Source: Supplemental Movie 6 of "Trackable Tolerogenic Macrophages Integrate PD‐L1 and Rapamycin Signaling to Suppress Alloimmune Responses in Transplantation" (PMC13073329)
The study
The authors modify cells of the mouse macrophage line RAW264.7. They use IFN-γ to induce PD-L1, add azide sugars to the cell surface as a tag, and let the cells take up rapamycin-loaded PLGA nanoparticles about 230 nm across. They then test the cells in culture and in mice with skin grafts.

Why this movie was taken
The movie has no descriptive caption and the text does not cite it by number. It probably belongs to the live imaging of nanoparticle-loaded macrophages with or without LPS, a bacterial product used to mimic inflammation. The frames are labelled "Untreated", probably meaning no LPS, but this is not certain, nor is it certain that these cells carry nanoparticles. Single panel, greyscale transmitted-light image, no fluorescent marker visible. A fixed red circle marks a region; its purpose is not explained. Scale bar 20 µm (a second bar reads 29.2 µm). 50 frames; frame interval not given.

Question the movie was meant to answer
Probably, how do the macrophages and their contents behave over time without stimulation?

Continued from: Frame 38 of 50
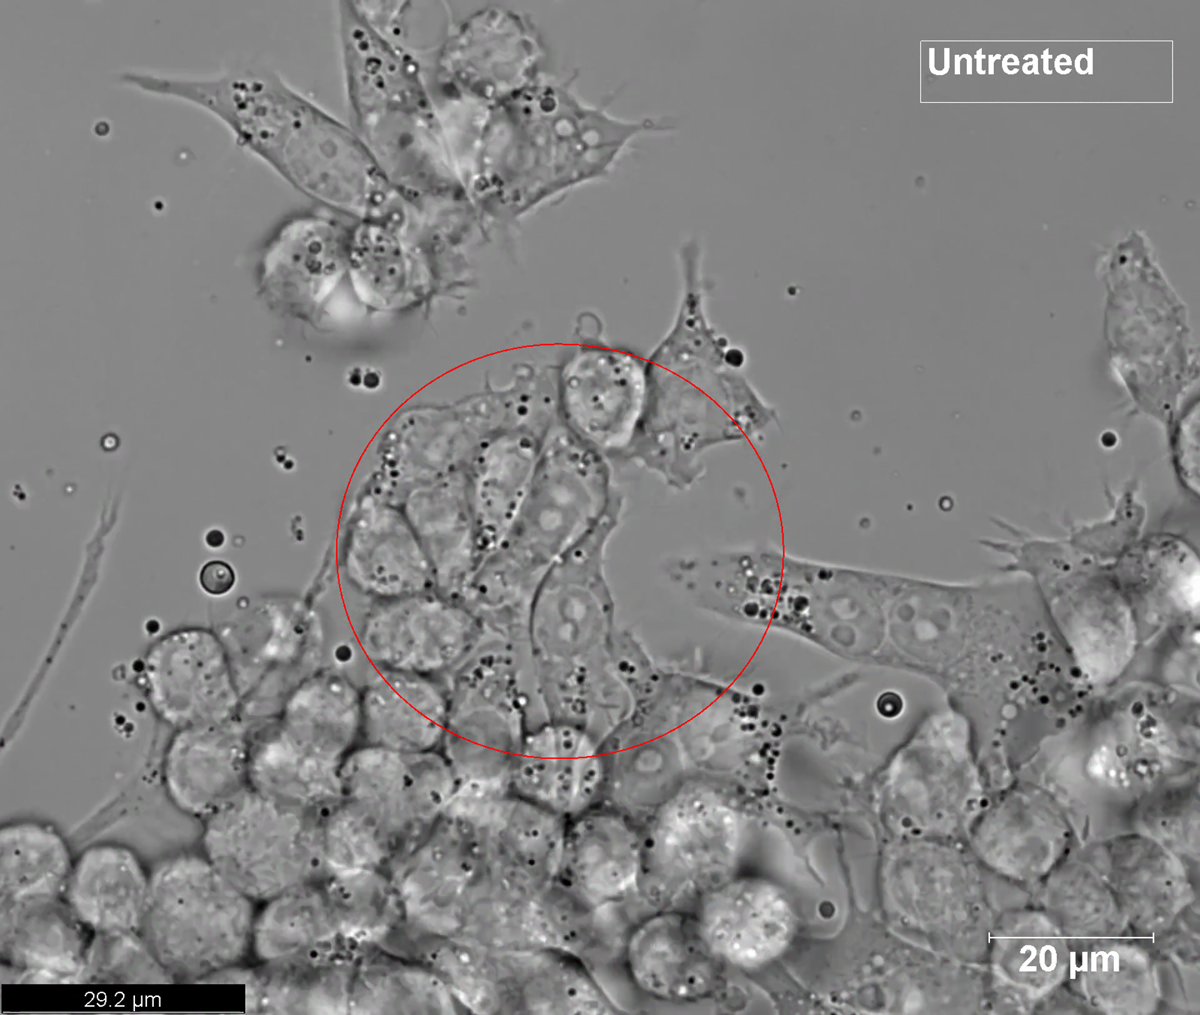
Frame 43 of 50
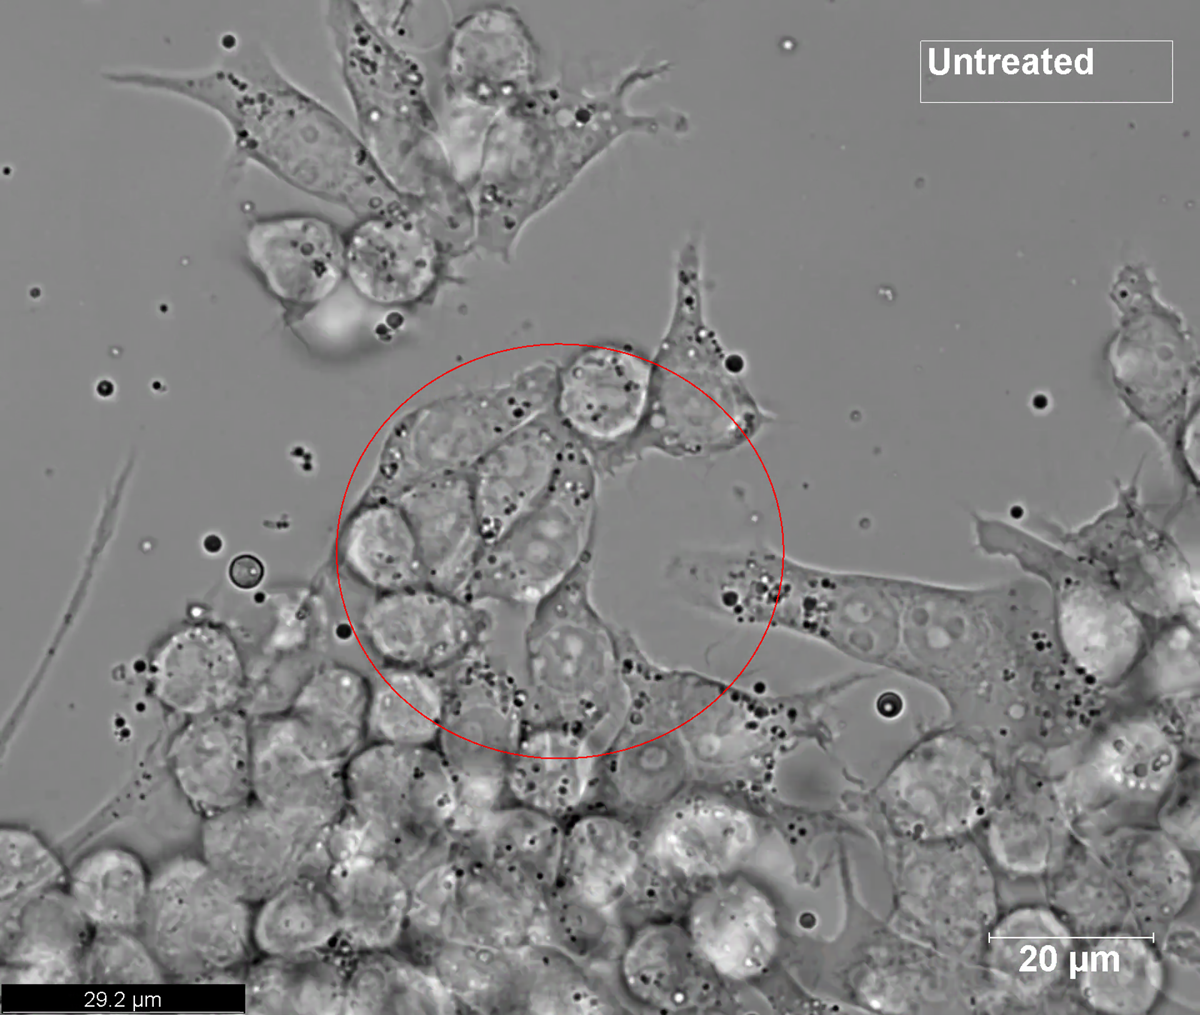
The two-nucleus body keeps its polarity but slows, and its rear now lags. Both nuclei move only about 2 µm further toward the far foot, while the tapered tail re-spreads as a faint veil with granules strung along it. Residual adhesions probably hold the tail while the cytoplasm ahead is pulled forward. At the foot, granules draw back from the narrow process and collect inside, with no visible discharge.

Inside the circle, two flattened cells with prominent nucleoli shift about 4–6 µm toward the main cluster. The lower one gives up much of its thin flank along its neighbour, and late on a gap opens beside them, consistent with cells pulling on and loosening shared contacts. A cell at the outer rim meanwhile domes up.

Below the foot, the blunt lobe is withdrawn as its cell rounds, as a pressure-driven bulge could do. The fan cell's long filopodia give way to one thick arm, and in the isolated group a pointed process forks. The rim sphere stays beside its cell without engulfment.

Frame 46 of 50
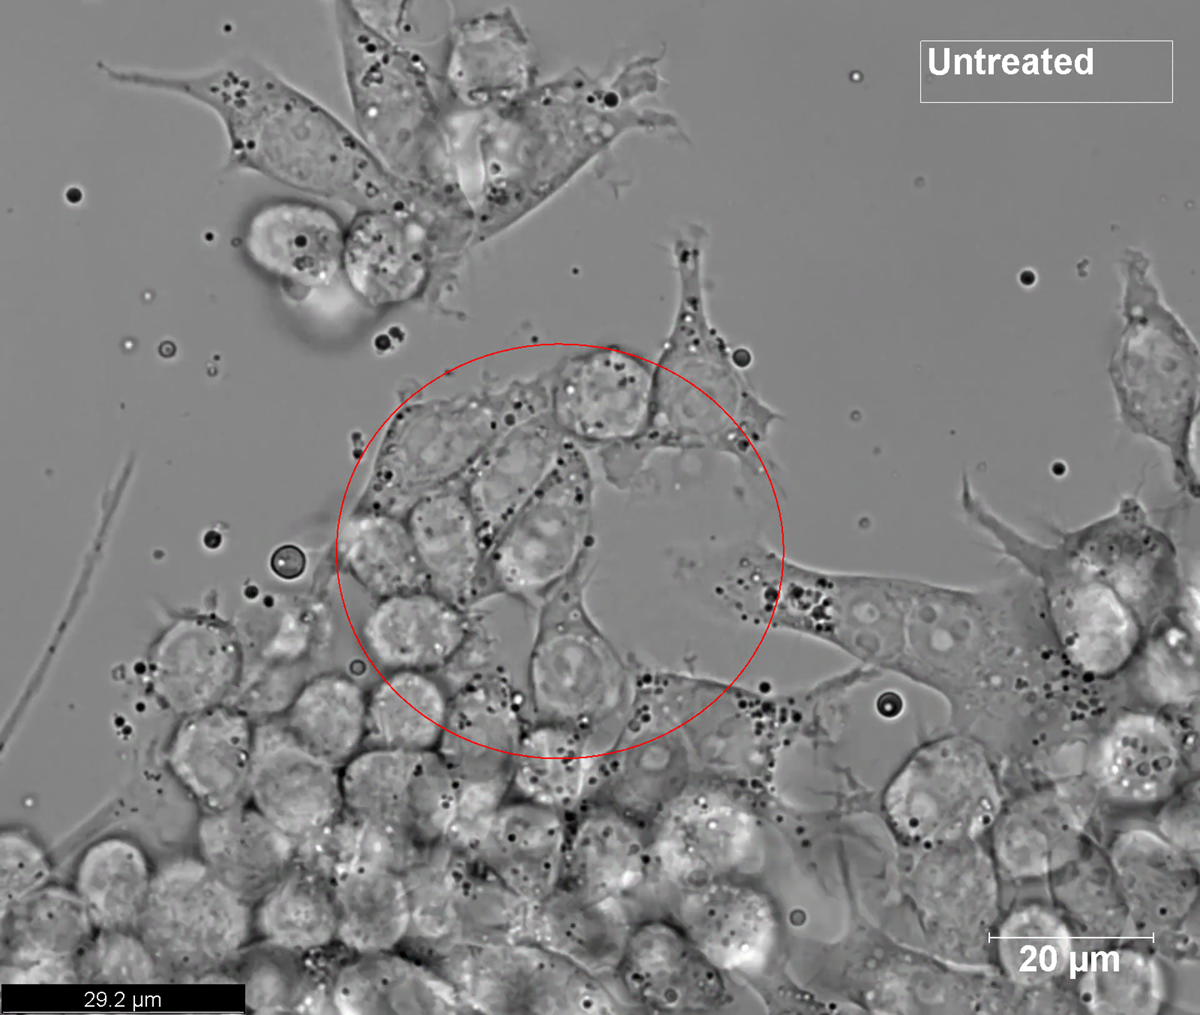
The two-nucleus body has paused. Both nuclei stay almost in place, so its earlier advance toward the far foot was not sustained. At the rear, the largest granule moves about 5 µm toward the nuclei, mostly in the first frame, and joins a tighter pack while smaller granules remain on the faint veil. With the nuclei still, this looks more like inward transport or local cytoplasmic contraction than whole-cell movement. The foot's granules disperse, then regroup beside the fan cell, with no visible discharge.

That fan cell's blunt arm narrows into a long pointed process, while the ragged cell behind it thickens into a dome. Inside the circle, the gap persists as the lower cell narrows, still joined to its neighbour by a thin neck, so some adhesion survives the pulling. In the isolated group, the forked process frays into several tips. The lower cell there withdraws its pointed foot and within one frame, from 43 to 44, rises into a tall dome partly out of focus, probably because it has let go of much of the substrate.

The sphere outside the upper rim turns from dark to ring-like, probably changing height, but stays within about 1 µm of its former position, without engulfment.

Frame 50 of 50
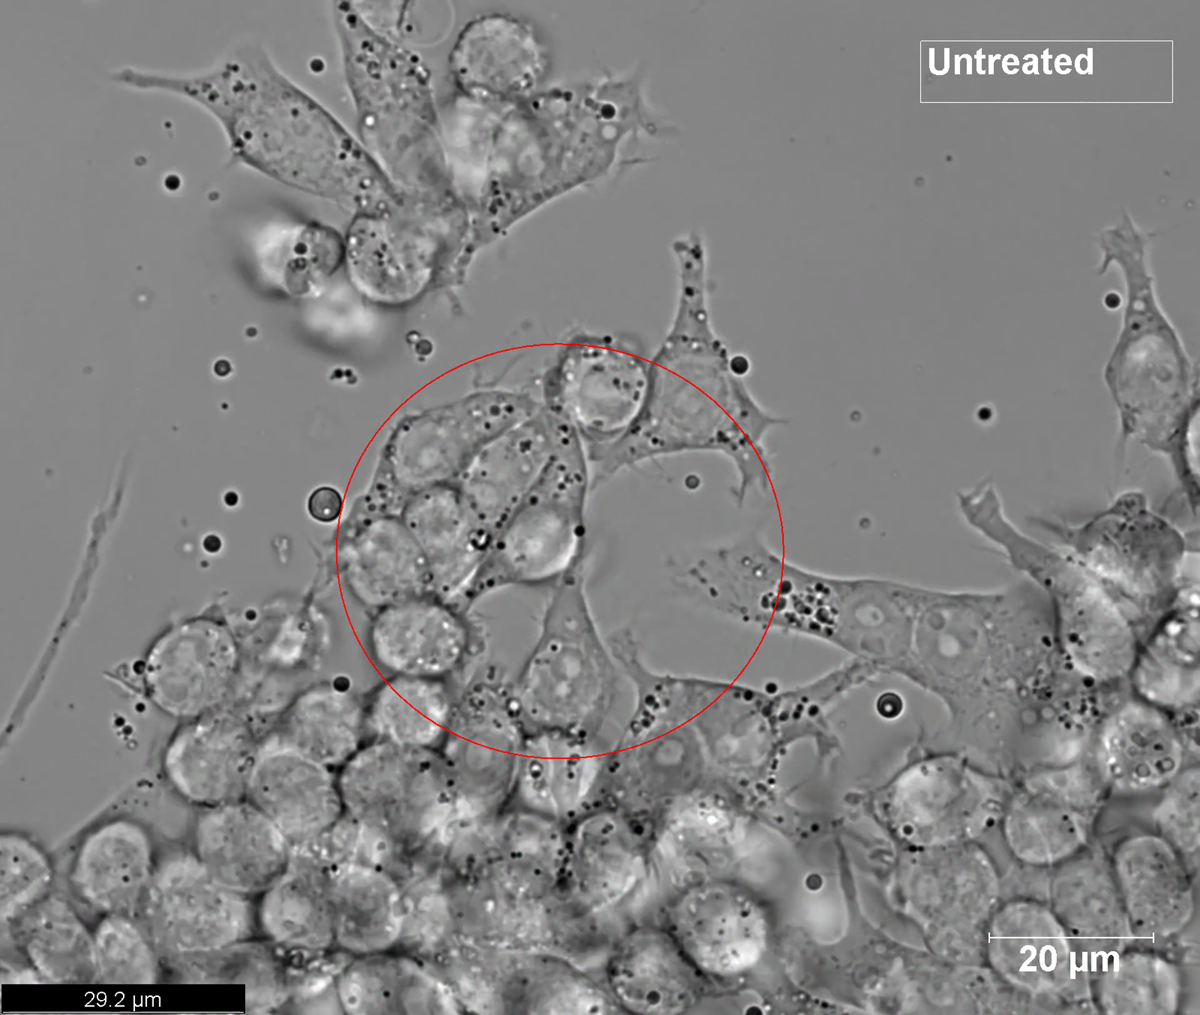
The macrophages end the movie still trading spread edges for contracted ones. Inside the circle, the cell above the gap domes up between frames 48 and 49, while the lower cell tapers toward it through a thin but surviving contact. Nearby ragged edges smooth, so cortical tension is probably compacting this group. In the isolated group, the angular upper cell rounds, the frayed process shortens, and the lower cell that had already risen into a tall dome blurs further, probably lifting more while still beside its neighbour.

The two-nucleus body remains nearly stalled, its nuclei creeping only about 1 µm. Rear granules pack more tightly beside the nuclei, consistent with inward transport or local contraction, while a few stay on the veil. The foot's granules scatter and regroup without visible discharge. The fan cell thickens its pointed process into a blunt, then forked arm and stretches along it.

The rim sphere remains outside its cell, and the largest free sphere drifts about 8 µm back to the cluster's outer edge. Across the movie, remodelling is continual but local, with no confirmed engulfment, discharge or division; drug release remains unresolved.

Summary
RAW264.7 macrophages probe their surroundings by balancing actin-driven protrusion against myosin contraction and adhesion, while the cytoskeleton holds and moves their vesicles. This machinery is known from other work; the movie shows only shape and granules. Times are frame numbers because no interval is given.

From frame 1 to 50 most cells stayed in their clusters and remodelled locally. In the isolated group, cells flattened, domed and re-spread repeatedly (frames 3–11, 29–38), and two rose out of focus (frames 23 and 44). Neighbours often did opposite things, which fits local control rather than a shared stimulus.

The elongated two-nucleus body travelled most clearly. Both nuclei moved roughly 16–19 µm toward its far foot: a slow creep over about 9 µm to frame 29, a faster run in frames 29–38, then a near stall from frame 43. Its rear granules followed, ending packed behind the nuclei, while the foot's granules repeatedly scattered and regrouped. Inside the circle, flattened cells pulled apart from about frame 43, leaving a thin surviving contact. I saw no confirmed division, engulfment or discharge.

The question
The movie partly answers the question. It clearly shows that the macrophages, labelled untreated, remain active: they extend and withdraw processes throughout without spreading together (frames 1, 11, 22, 34, 50). Their granules move but stay clustered inside cells, best seen in the two-nucleus body in frames 22–50, with no visible discharge.

On its own it does not show what the granules are. The fluorescence recording of the same field (Movies 4 and 5) helps: many granules and the free spheres fluoresce, so much of this material is probably labelled particle cargo, single or clumped, although some granules stay dark. Average fluorescence over the main clusters, brightest spots excluded, stays within about 8% of its starting value, which suggests retention but could hide loss balanced by uptake. Released rapamycin would still be invisible. LPS recordings exist (Movies 1–3) but show another, sparser field, so this movie remains a baseline. In other work LPS makes macrophage ruffles larger and more numerous (PMC8375126).

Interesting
1. The two nuclei advance together with granules trailing (frames 1–43). This could be one migrating binucleate cell, arising from fusion or failed cytokinesis, or two cells in tandem. Joint movement is clear; binucleation is uncertain, because a thin line crosses the body between the nuclei. Membrane and nuclear dyes with confocal imaging would decide, and blebbistatin would test whether rear contraction drives the advance.

2. Spheres touch cells for long periods. One stays beside the cell outside the circle's upper rim from frame 1 to 50. Another, in the notch beside the round cell at the rim, disappears between frames 22 and 23 while its fluorescence becomes a haze of similar total strength. Contact is fairly sure, binding moderately so; uptake of the second is a guess, since it may have moved out of focus. Optical sections and an outside-only quencher would separate these.

3. Granule-rich cells sit beside granule-poor ones, as inside the circle at frame 1, and one cell there holds many granules that scarcely fluoresce. Uneven uptake could give uneven drug doses, but dark granules may be lipid droplets. The difference is fairly sure; its meaning is a guess. Lysosome and lipid dyes beside the particle label, measured cell by cell, would test it.

